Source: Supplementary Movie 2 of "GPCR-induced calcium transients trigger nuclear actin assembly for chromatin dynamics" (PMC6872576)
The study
The authors use live imaging of cultured mouse NIH3T3 fibroblasts to ask whether and how signals from outside the cell, acting through G protein-coupled receptors and intracellular calcium, affect actin inside the nucleus.

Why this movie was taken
It is a close view of one cell treated with 750 nM A23187, a calcium ionophore used to raise intracellular calcium. The cell stably expresses nAC-GFP (gray), an anti-actin nanobody (actin chromobody) fused to GFP and a nuclear localization sequence, so the signal reports actin in the nucleus; the cytoplasm is not labelled. There is a single panel. Images were taken live on a confocal microscope, one every 4 s; the printed clock (min:s) runs from 00:00 to 01:56. Drugs were applied while scanning, but the exact moment of addition is not stated for this movie (in the companion Movie 1 it is time zero). Scale bar 10 µm.

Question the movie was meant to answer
Does the distribution of actin in the nucleus change during treatment with the calcium ionophore and, if so, when, where and for how long?

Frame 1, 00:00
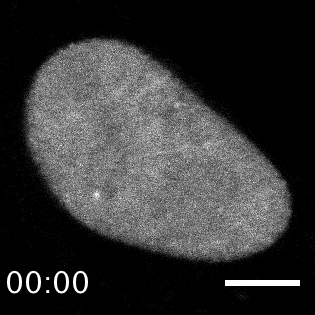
This is the nucleus of one living fibroblast, and its actin appears to be mostly dispersed, with no obvious filament network. The nAC-GFP nanobody fills the nucleoplasm almost evenly out to a smooth nuclear boundary. Because the probe binds actin but also diffuses when unbound, this even haze probably combines free probe with probe on monomers or short oligomers, and it cannot exclude sparse, short filaments. Slightly dimmer patches are probably nucleoli or dense chromatin that partly exclude the probe. One compact focus in the outer nucleoplasm, set a little inside one curved long side rather than on the envelope, is a local concentration of probe, perhaps a small actin cluster, but a single frame cannot show whether it is filamentous.

From other work, actin shuttles through nuclear pores. Exportin-6 carries it out with profilin, and importin-9 carries it in; cofilin was long thought to join importin-9 as a carrier, but recent binding work finds that the two compete for actin (PMC12860355). Nuclear actin is normally largely unpolymerised. Formins and other regulators can assemble it into filaments, and lowering the monomer pool can release MRTF-A to activate SRF genes.

A23187 carries calcium across membranes, bypassing receptors, so the experiment asks whether raised calcium alone is enough to reorganise this pool. Neither calcium nor cytoplasmic actin is visible here, and since the time of drug addition is not given, this frame is a starting reference rather than a certain untreated baseline.

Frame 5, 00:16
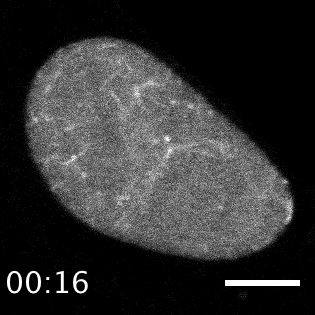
The nucleus is now assembling actin into filaments, within seconds and at several sites. A short strand appears beside the nuclear edge by 00:04, a central focus joins it by 00:08, several fragments follow by 00:12, and by 00:16 micrometre-long, bent or branched strands cross the interior while actin lines one nuclear pole. The haze is already dimming by 00:08, before strands are numerous, and keeps dimming as they multiply. Strands capturing probe and actin would do this, but the early part would need filaments too fine or too far from this plane to resolve, and bleaching or a focus shift could contribute.

This speed suggests polymerisation of actin already in the nucleus rather than import. Raised calcium probably activates a nucleator or elongator; the formin INF2, activated by calcium/calmodulin in other work and found at the inner nuclear membrane of these fibroblasts (PMC11549082), is a candidate. The early strand and later polar enrichment could mean assembly near the envelope, but central foci also appear. Bundling of invisible filaments could also make strands appear suddenly.

In hindsight, faint streaks at 00:00 near two of these sites, barely above the noise, hint that sparse filaments already existed. The original bright focus loses about half its excess brightness by 00:04, is still visible at 00:08 and is no longer distinct by 00:16, and no strand visibly grows from it.

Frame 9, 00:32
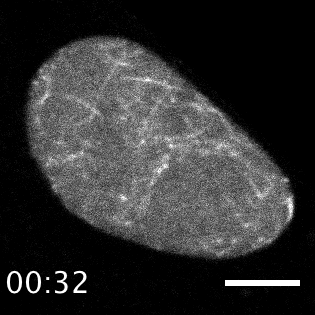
The nucleus is still building its actin network, and is also remodelling it. The central strand thickens by 00:20 and extends around a broad filament-poor area, its far arm reaching toward the actin-lined pole by 00:28. A separate short strand already lies in the arm's path near that pole at 00:24, so the arm probably completes itself by joining pieces assembled at different sites, rather than only by growth from one end; bundling or movement into the focal plane could help. The new stretch is at most about 5 µm in 4 s. That is roughly 1 µm/s, and less if the printed bar is too large, as a 40 µm nucleus would suggest, so unusually fast elongation is not required. The strands may be following gaps between chromatin domains, but chromatin is unlabelled.

Near the envelope on one long side, a bent strand gives way by 00:28 to a straighter one, longer still by 00:32, perhaps through crosslinking or tension. Elsewhere fragments flicker while the polar lining, brighter by 00:20, persists, suggesting that some actin is more stable or better anchored there. Assembly therefore still seems to outpace disassembly, though the gain is slowing by 00:32, consistent with a sustained calcium effect; calcium itself is not measured. The nuclear outline hardly changes, so the network is not grossly deforming the nucleus.

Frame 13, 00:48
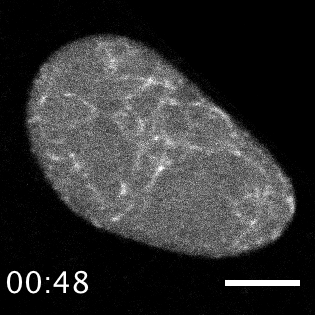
The nucleus now seems to be maintaining its actin network by turnover rather than expanding it: new strands appear while others break up, with no clear overall gain. The central strand beside the filament-poor area persists throughout, and the strand bordering that area sharpens by 00:40. In contrast, the arm reaching toward the actin-lined pole fragments by 00:40, and a loose mesh occupies that region by 00:48. Near the opposite long side, a thin, faint strand becomes visible at 00:48, and a nearby focus becomes a short rod that changes orientation.

The straight strand near the envelope lasts until about 00:40, then bends and joins an oblique strand. This could reflect crosslinking, lost tension, or overlap in the optical section. Ongoing nucleation balanced by severing, perhaps by cofilin, would explain the mixture, though strands leaving focus could mimic loss. The polar lining is weaker at 00:48, so its suggested extra stability is now less certain.

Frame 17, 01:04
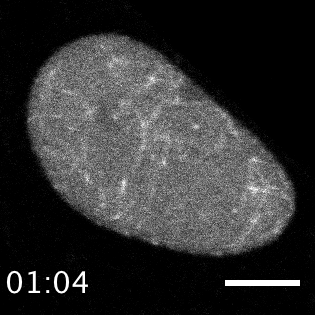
The nucleus has tipped toward net disassembly of its actin network, but mainly outside the narrower pole. Filaments thin from about 00:52, although the main strands hold until 00:56 and the central one even continues as a thin arc toward the nearby long side. By 01:00 it has shrunk to a short bright remnant, and the strand bordering the filament-poor area has broken up. By 01:04 the interior is reduced mostly to fragments and the polar lining has faded to little more than the haze. Just inside that pole, however, the mesh has become branched strands that cover as much area as at the network's peak, so disassembly is regional. The haze is brighter again, having recovered about half its loss in the filament-poor area, as expected if filaments release actin and probe. Such recovery makes bleaching a poor explanation for most of the earlier dimming, though a focus shift could contribute.

The short rod persists throughout, perhaps because it is tightly bundled. A mid-nucleus strand, only a faint trace at 00:48, sharpens at 01:00 and is still there at 01:04; it lies a few micrometres from the failing central strand and is a separate structure. Some assembly or bundling therefore continues. Probably calcium is falling as pumps clear it, so nucleation weakens while severing by factors such as cofilin goes on; neither is measured here.

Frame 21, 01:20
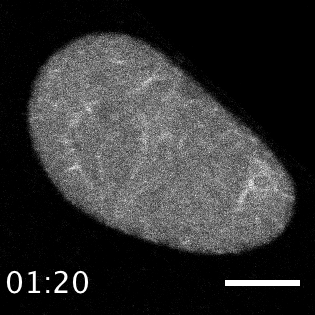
The nucleus keeps losing actin filaments, first across the interior and only later at the narrower pole. The central strand that bordered the filament-poor area does not recover. The separate mid-nucleus strand that sharpened at 01:00 instead persists in every frame: at 01:08 and 01:12 it forms a long, thin arc toward one long side, apparently lining up with the short rod. A weaker strand runs alongside it from 01:08 to 01:16, near the old central site, so a little local reassembly or return into focus is possible there. The arc is faint by 01:20 but not gone. The rod stretches into a thinner strand at 01:08, is faint by 01:12 and gone by 01:16, so it was not the lasting, tightly bundled structure I suggested.

At the narrower pole, strands rearrange in every frame and on average stay near their peak coverage until 01:12, after which they begin to thin, ending as a branched bundle about one-ninth of the nuclear length. Beside the straighter long side a focus becomes a short oblique strand. Nucleation or bundling probably continues at these sites while severing dominates elsewhere. The increasingly even haze fits actin returning to the dispersed pool, with the nuclear outline little changed.

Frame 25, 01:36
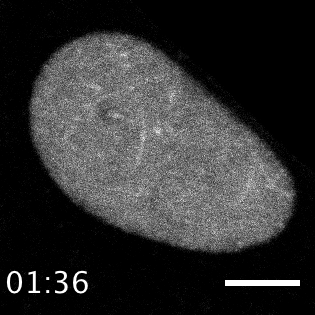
The nucleus is clearing most of its remaining actin strands, but one interior strand outlasts the others. The branched bundle near the narrower pole holds through 01:28, loses its sharpness by 01:32 and is only a diffuse trace by 01:36, while the oblique strand beside the straighter long side is gone by 01:32. The mid-nucleus strand, faint at 01:20, is sharp at 01:24 and 01:28, shorter at 01:32 and long again by 01:36. It stays in one place and never fully disappears, so it looks like a single persistent bundle whose visible length and brightness fluctuate, rather than one that is lost and rebuilt. It may be crosslinked or protected from severing; small movements through focus could cause some of the fluctuation.

Small foci and short rods still appear, including a focus beside this strand from 01:32 and a rod at 01:36 beside a dim round patch, probably a nucleolus or dense chromatin now better in focus. Nucleation therefore probably continues weakly, but new filaments no longer grow or bundle into a network. Because A23187 presumably remains present, the decline would fit a transient calcium rise or desensitised assembly machinery; this movie cannot separate them.

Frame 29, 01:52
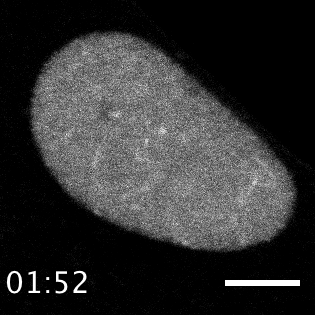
The nucleus has settled into a mostly dispersed state with low-level actin turnover, so the large assembly response has been transient: clear by 00:16, and in net decline from about 00:52. The mid-nucleus strand, visible without a break since 01:00, is still sharp at 01:40, then shortens and dims, leaving by 01:52 only a short bent fragment, as severing and depolymerisation would produce. A single bundle has thus survived for roughly 50 s while most of the network around it was lost.

Some filaments still form or persist. The focus beside that strand brightens at 01:40, gains a short extension at 01:48 and is compact again by 01:52, while a faint new strand appears in the broader half at 01:48. At the narrower pole, a diffuse trace resolves into a short oblique strand, which may be rebundling or better focus.

Residual nucleation thus probably continues without sustaining a network. Since the outline and haze barely change in this interval, actin seems to have been redistributed within the nucleus rather than lost from it, although free probe could hide modest export.

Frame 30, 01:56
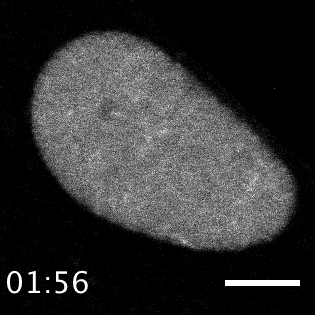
The nucleus ends the movie with its actin mostly dispersed, and the last 4 s bring only slight further loss of filaments. The bent fragment left from the mid-nucleus strand and the faint strand in the broader half are no longer distinct, and the strand at the narrower pole has weakened but can still be made out. The focus beside the mid-nucleus strand's site now appears as a faint, short streak, which could be weak local reassembly or rotation of a small bundle. Small foci remain beside the dim round patch and at the nuclear edge; these changes are close to frame-to-frame noise.

Over the whole movie, strands were clear within about 16 s, the network stayed near its maximum from about 00:28 to 00:48, and it then broke down unevenly over the next minute, in the interior before the narrower pole. Nuclear actin can thus reorganise rapidly and reversibly, probably through brief calcium-driven nucleation followed by severing and depolymerisation. Without a calcium readout, an untreated control or inhibition of a formin such as INF2 here, that mechanism remains an inference.

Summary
Nuclear actin is normally kept mostly unpolymerised, as a pool that nucleators can draw on. In this fibroblast nucleus, the pool switched briefly into filaments and then largely dispersed again. At 00:00 nAC-GFP was nearly even apart from a focus and very faint streaks. Short strands appeared from 00:04, and by 00:16 they crossed the interior and actin lined one pole. The network was near its maximum from about 00:28 to 00:48, turning over without clear net gain, and declined from about 00:52. The interior broke up first; strands at the narrower pole kept near-peak coverage until about 01:12. One mid-nucleus strand lasted from 01:00 to about 01:48, and actin was mostly dispersed by 01:52–01:56.

The haze began to dim just before strands became numerous. In filament-poor areas it later recovered nearly fully, and over the whole nucleus about three-quarters, so actin and probe probably moved between dispersed and filamentous pools; a focus shift may account for part of it. In other work, calcium/calmodulin activates the formin INF2, which in these fibroblasts also sits at the inner nuclear membrane (PMC11549082). Brief nucleation, then severing and depolymerisation, is my likely explanation, but neither calcium nor these regulators were observed.

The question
Yes, nuclear actin changes distribution, rapidly and reversibly. Strands appear from 00:04 in the interior and near the envelope, are extensive from about 00:20 to 00:56 (see 00:32), are mostly fragments in the interior by 01:04, though not at the narrower pole, and are nearly gone by 01:56. The response stays above half its maximum for roughly 45–50 s, with weaker strands for about another 50 s.

For this one cell, the movie clearly answers whether and where within the imaged plane. It answers when and how long only on the movie clock, since the moment of drug addition is unknown. Alone, it cannot show that calcium caused the change: there is no calcium readout or untreated control. In the study's companion movies, other A23187-treated nuclei show the same rise and fall, and INF2-knockout nuclei form no comparable network, which supports INF2. Single-plane imaging may miss or mimic strand loss, and the printed bar implies a 40 µm nucleus, about twice the length of those in companion Movie 1, so absolute lengths are uncertain.

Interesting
First, one mid-nucleus strand stayed in place for about 50 s (01:00–01:48) while most strands around it were lost. It could be a crosslinked or severing-resistant bundle, or one continually rebuilt along the same path. Its persistence is clear; the cause is a guess. Bleaching a stripe across such a strand, with fast volumetric imaging, would separate stability from renewal.

Second, strands border a broad filament-poor area at 00:32, and a short rod lies beside a dim round patch at 01:36. Chromatin or nucleoli may confine filament paths. The arrangement is visible, but the cause is a guess. Labelling DNA and nucleoli, then altering chromatin compaction, would test it.

Third, the narrower pole behaved differently twice: its envelope lining was brightest at 00:20–00:24 and weakened while interior strands persisted, and the mesh just inside it then outlasted the rest of the network. Envelope and interior filaments may be regulated separately, for example by a nucleator at the inner membrane. Bright polar linings also form in a nucleus of companion Movie 1, so they are not unique to this cell, but confidence in separate regulation is low. Lamin co-imaging across many cells, with INF2 loss and rescue by membrane-bound or soluble forms, would test it.

